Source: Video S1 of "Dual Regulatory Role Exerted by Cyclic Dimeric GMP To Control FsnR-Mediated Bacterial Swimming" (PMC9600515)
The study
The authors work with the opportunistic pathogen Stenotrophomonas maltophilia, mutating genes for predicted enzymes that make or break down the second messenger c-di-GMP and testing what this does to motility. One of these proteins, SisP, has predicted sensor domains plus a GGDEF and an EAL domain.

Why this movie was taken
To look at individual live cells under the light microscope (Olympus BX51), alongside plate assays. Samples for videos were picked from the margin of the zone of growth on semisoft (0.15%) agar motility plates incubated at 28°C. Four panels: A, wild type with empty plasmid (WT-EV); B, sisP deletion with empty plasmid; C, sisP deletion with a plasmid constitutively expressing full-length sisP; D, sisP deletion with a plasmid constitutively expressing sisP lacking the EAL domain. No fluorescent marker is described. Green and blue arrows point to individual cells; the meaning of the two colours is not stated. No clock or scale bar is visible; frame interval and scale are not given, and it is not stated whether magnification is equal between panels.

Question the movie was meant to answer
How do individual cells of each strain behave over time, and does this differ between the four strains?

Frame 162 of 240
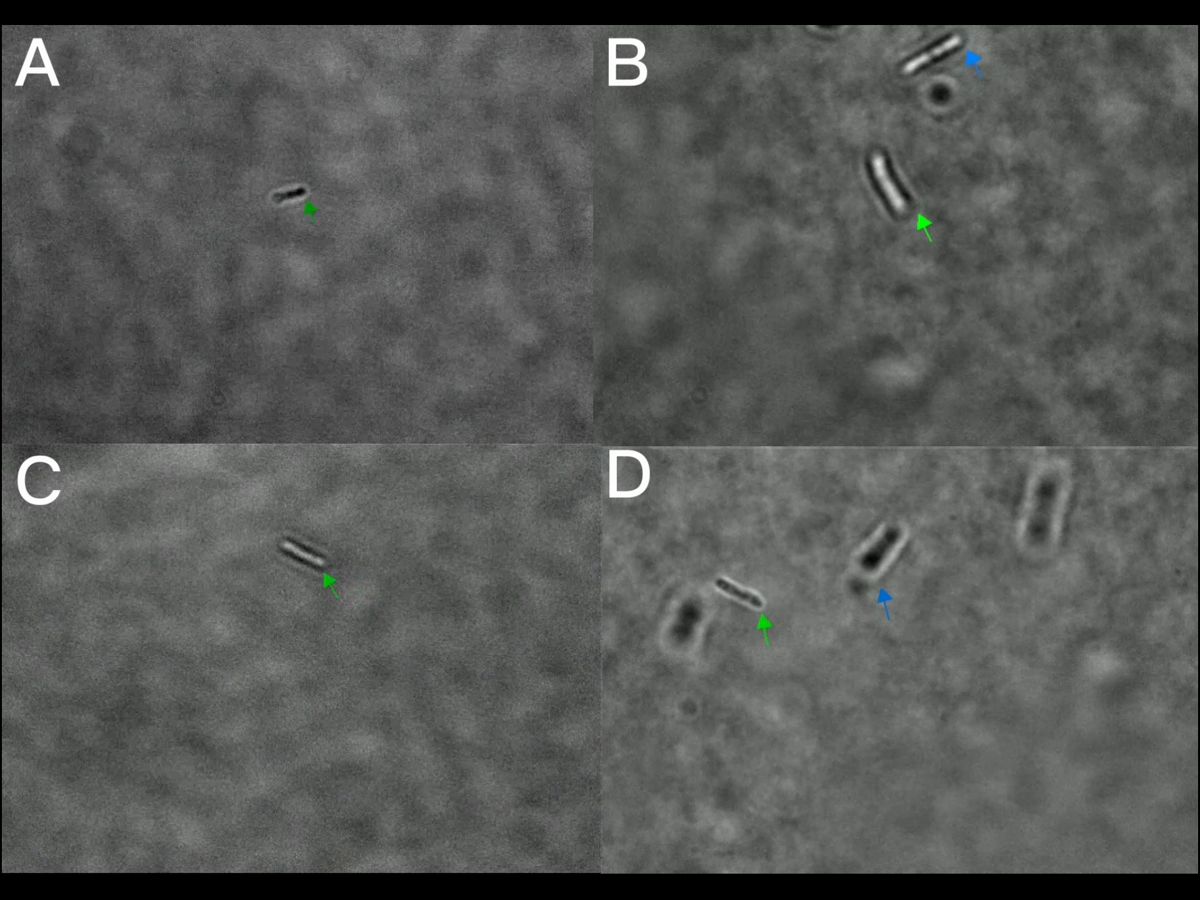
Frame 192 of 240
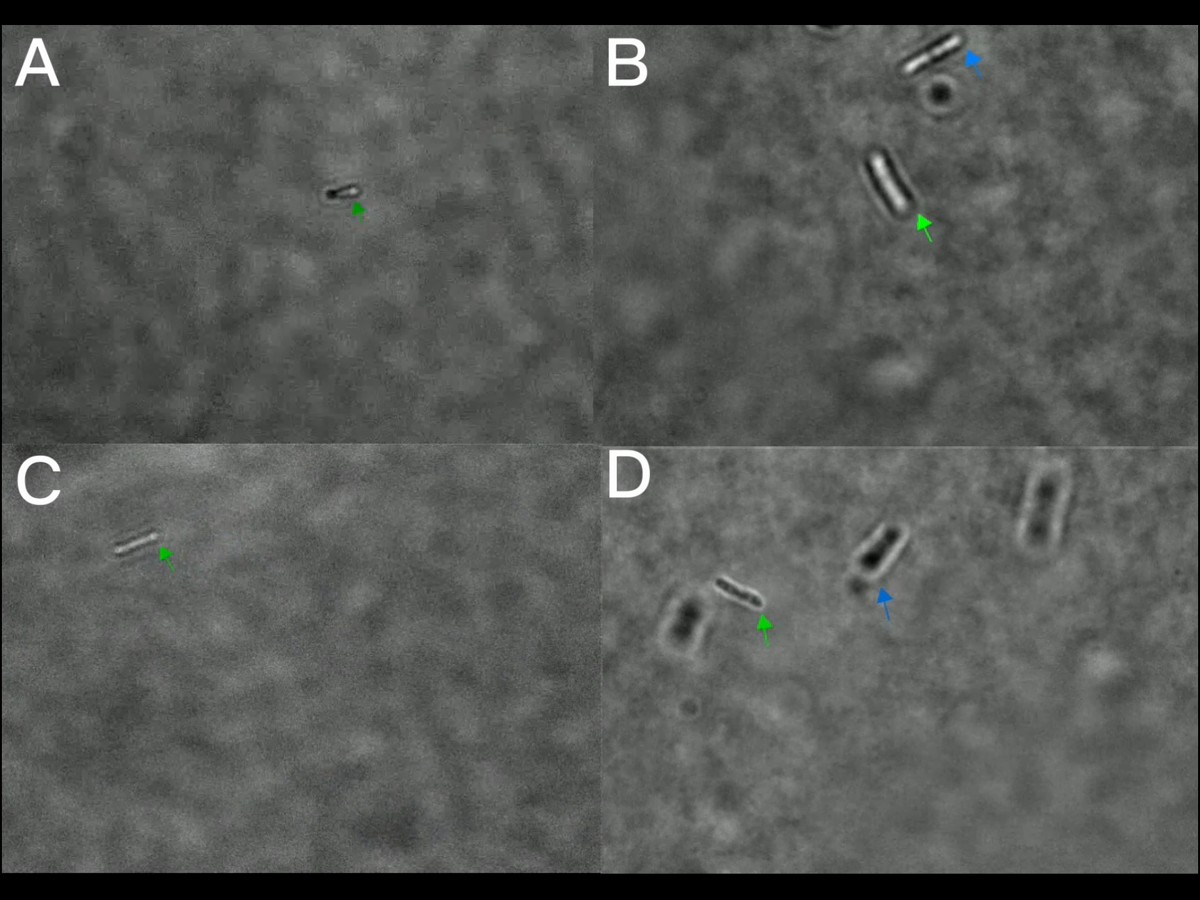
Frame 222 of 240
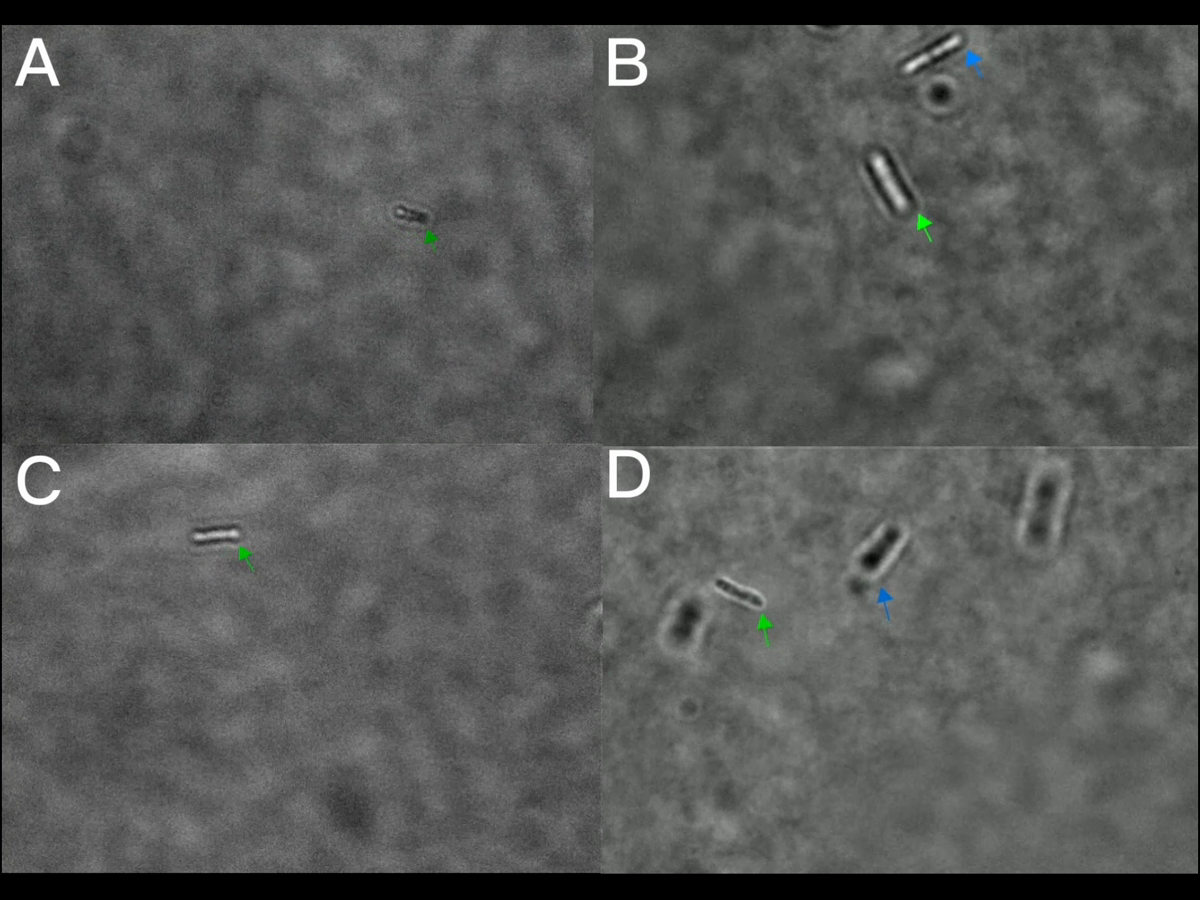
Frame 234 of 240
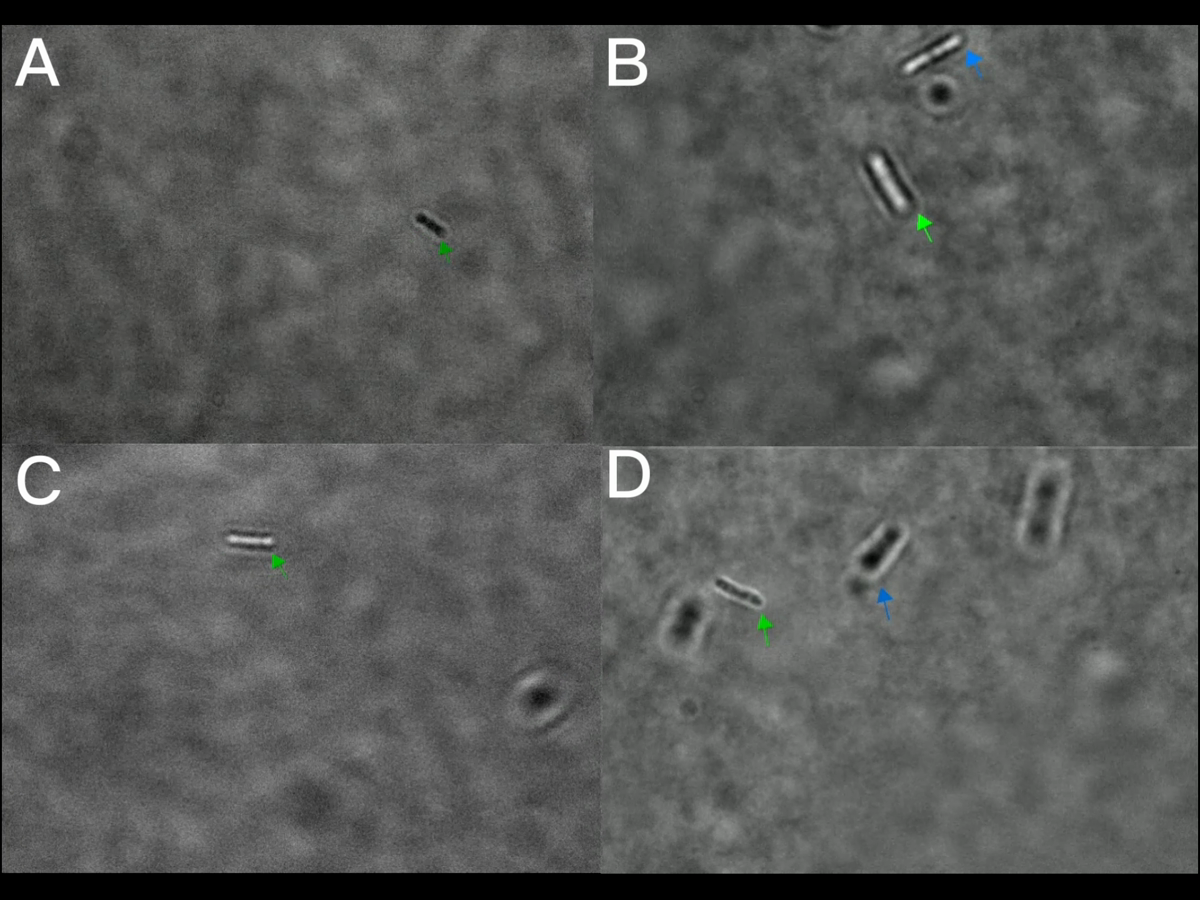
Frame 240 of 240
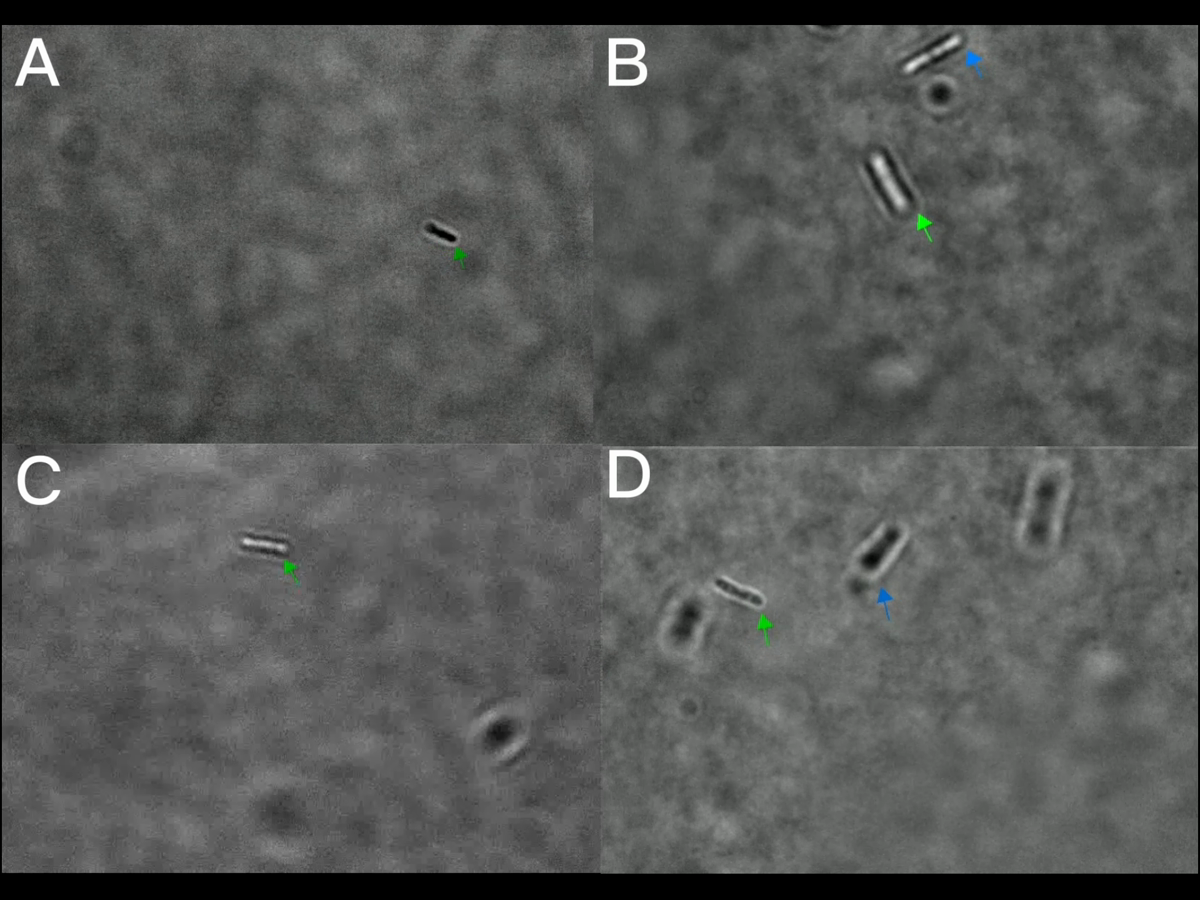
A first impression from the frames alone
The complemented cell backs along its own track at about half speed, while the wild-type cell leaves its track. Seen: between about frames 198 and 240 the complemented cell returns over the positions it held at about frames 171-185. Its lateral offset is well under a cell width, and its body angle at matching positions agrees to within roughly 5 degrees, but each step is about half as long. The wild-type cell swings back toward its old angle in its first reverse step, then tips the other way (about frames 117-123). It runs to one side of its incoming arc by about one body length. Established: at low Reynolds number, reversing a motor at fixed geometry and height should retrace the same curve, and motor speed sets only the pace. Inference: the complemented cell fits a plain motor reversal at lower rotation rate. The wild-type cell needs an added change, such as flagellar shape, tilt or height. The earlier summary gave both reversals one explanation, but they may be different events.

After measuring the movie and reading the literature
Two bacteria back up slowly, only one retraces
In one reversal per strain, both cells back up at half speed or less; the complemented cell (1 of 1) returns nearly over its curved path, while the wild-type cell (1 of 1) leaves its path after about one body length as its focus changes.

What cannot be tested comes first. Each strain shows one reversal, flagella are invisible, and wall distance, motor rate, scale and clock are missing. The paths are seen; their cause is inferred.

The movie holds each exposure for six frames, giving about 41 real images, and the background is still to under 0.1 px. Predicting each outgoing position from its neighbours works to 0.8 px sd.

The complemented cell (1 of 1) nearly retraces. Backing along its arc from f192, it drifts 6.5 px aside over 132 px, with its body 3-8 degrees off the former angle. Matching images from the same place agrees. A straight return would be 24 px off by 100 px. But the offset is one-sided and beyond tracking error, and contrast is higher on the way back, so it is not a perfect replay at the same height.

The wild-type cell (1 of 1) pauses near f102, rocks one way then the other, overlaps its old path for about 50 px, and leaves it. It runs almost straight for about 130 px and only later curves. Its focus contrast changes strongly meanwhile, which suggests a change of height or tilt.

The contrast in speed does not separate the two: both (2 of 2) slow down, to 0.48 in the complemented cell and 0.37 in the wild type. The complemented cell also slowed while going forward at f144-156 and hardly turned then. That speaks against motor speed setting only the pace, and a lower motor rate at fixed geometry is not demonstrated.

Ordinary explanations exist. In P. putida, the nearest case opened, cells pushed or pulled by polar flagella curve opposite ways near glass, and cells with wrapped flagella run mostly straight at about half speed (model). The complemented cell's curvature points to pulling. The wild type's slow straight stretch would suit wrapping, or simply leaving the wall; these cannot be told apart here. Left as slightly odd is one backing run both slow and curved, since P. putida pullers were not slower than pushers. A puller nearer the wall could do this (inference).

The paper says only that these strains swim relatively normally. Figures 2, 3, 4, 5 and 7, Fig S3 and Table S1 show no tracks or reversals. Nothing here can be tied to sisP or to either strain as a group. It is a valid small observation of a known kind.

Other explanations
Percentages overlap where stated.
1. Wrapped flagella in A at f108-168 (about 25%): for, slow and straight, pause and rocking at the switch. Against or neutral, large focus change gives straightness by leaving the wall; untestable without labelled flagella.
2. Wrapped flagella in C (about 10%): for, half speed. Against, clear curvature of 0.338 deg/px; wrapped paths reported straight with or without a wall.
3. C is the same geometry with only a slower motor, as the first reader proposed (about 20%, overlaps with best): for, near-retrace. Against, one-sided offset beyond error, higher contrast on return, forward slow episode without turning; motor rate unmeasured.
4. Puller pressed nearer the wall, with more drag (about 30%, overlaps with best): fits slow curved backing; wall distance unmeasured.
5. Strain effect of sisP (under 5% on this evidence): n=1 each, possibly unequal magnification.
6. Drift, splicing or clock change (about 3%): background drift under 0.1 px; a second dark object in C kept steps of roughly 8-16 px over f174-222 without halving at the turn, a weak clock control that does not cover f144-162 or panel A.
7. Tracking error (about 5%): forward leave-one-out lateral sd 0.8 px, well below A's departure; A's single-exposure angles are uncertain by 5-10 deg.

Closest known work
Nearest, PMC5711944 (opened): P. putida polar tuft; pushers curve right and pullers left near glass, wrapped cells run mostly straight at about half speed, pushers and pullers equal in speed. Same: reversal with speed change, opposite curvature. What is left here: two single examples in S. maltophilia, and one backing run both slow and curved, which is not how that paper describes either pull or wrap.
PMC9021275 (opened): lophotrichous model; push, pull and pause give 0 or 180 deg turns, entering wrapping reorients the body, wrapped paths straight with or without a wall. Simulation only.
PMC5155295 (opened): P. aeruginosa near surfaces; alternating CW and CCW sections expected from forward and backward swimming; cites Magariyama 2005 for wall-effect asymmetry (PMC1305512, could not be opened).
PMC8478464 (opened): V. cholerae; handed forward curvature at a surface and frequent speed drops within runs, like C's forward slowing; 3D, other species.
PMC9765564 (opened): P. putida alternating speeds and slow wrapped mode.
PMC13507449 (opened): P. putida modes in shear flow with labelled flagella.
PMC8998449 (opened): S. maltophilia polar flagella; passages read report no single-cell reversal.

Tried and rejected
Frame duplication as the cause of A's pause at f96-107: position unchanged but body tilt differs between f98 and f104, so probably real, though poorly encoded. The rod fit jumped to a fringe in some defocused frames (f36 and f192 in A, f234 in C), so moments are primary; its 9.2 px offset in C is at that f234. The f240 match in a check snapped to the loop crossing; restricting the branch gave -6.5 px and -4.6 deg. Speed in um/s not attempted: no scale or clock. Searches for retracing and boundary asymmetry found no direct bacterial match; two cited papers were not in the open collection.

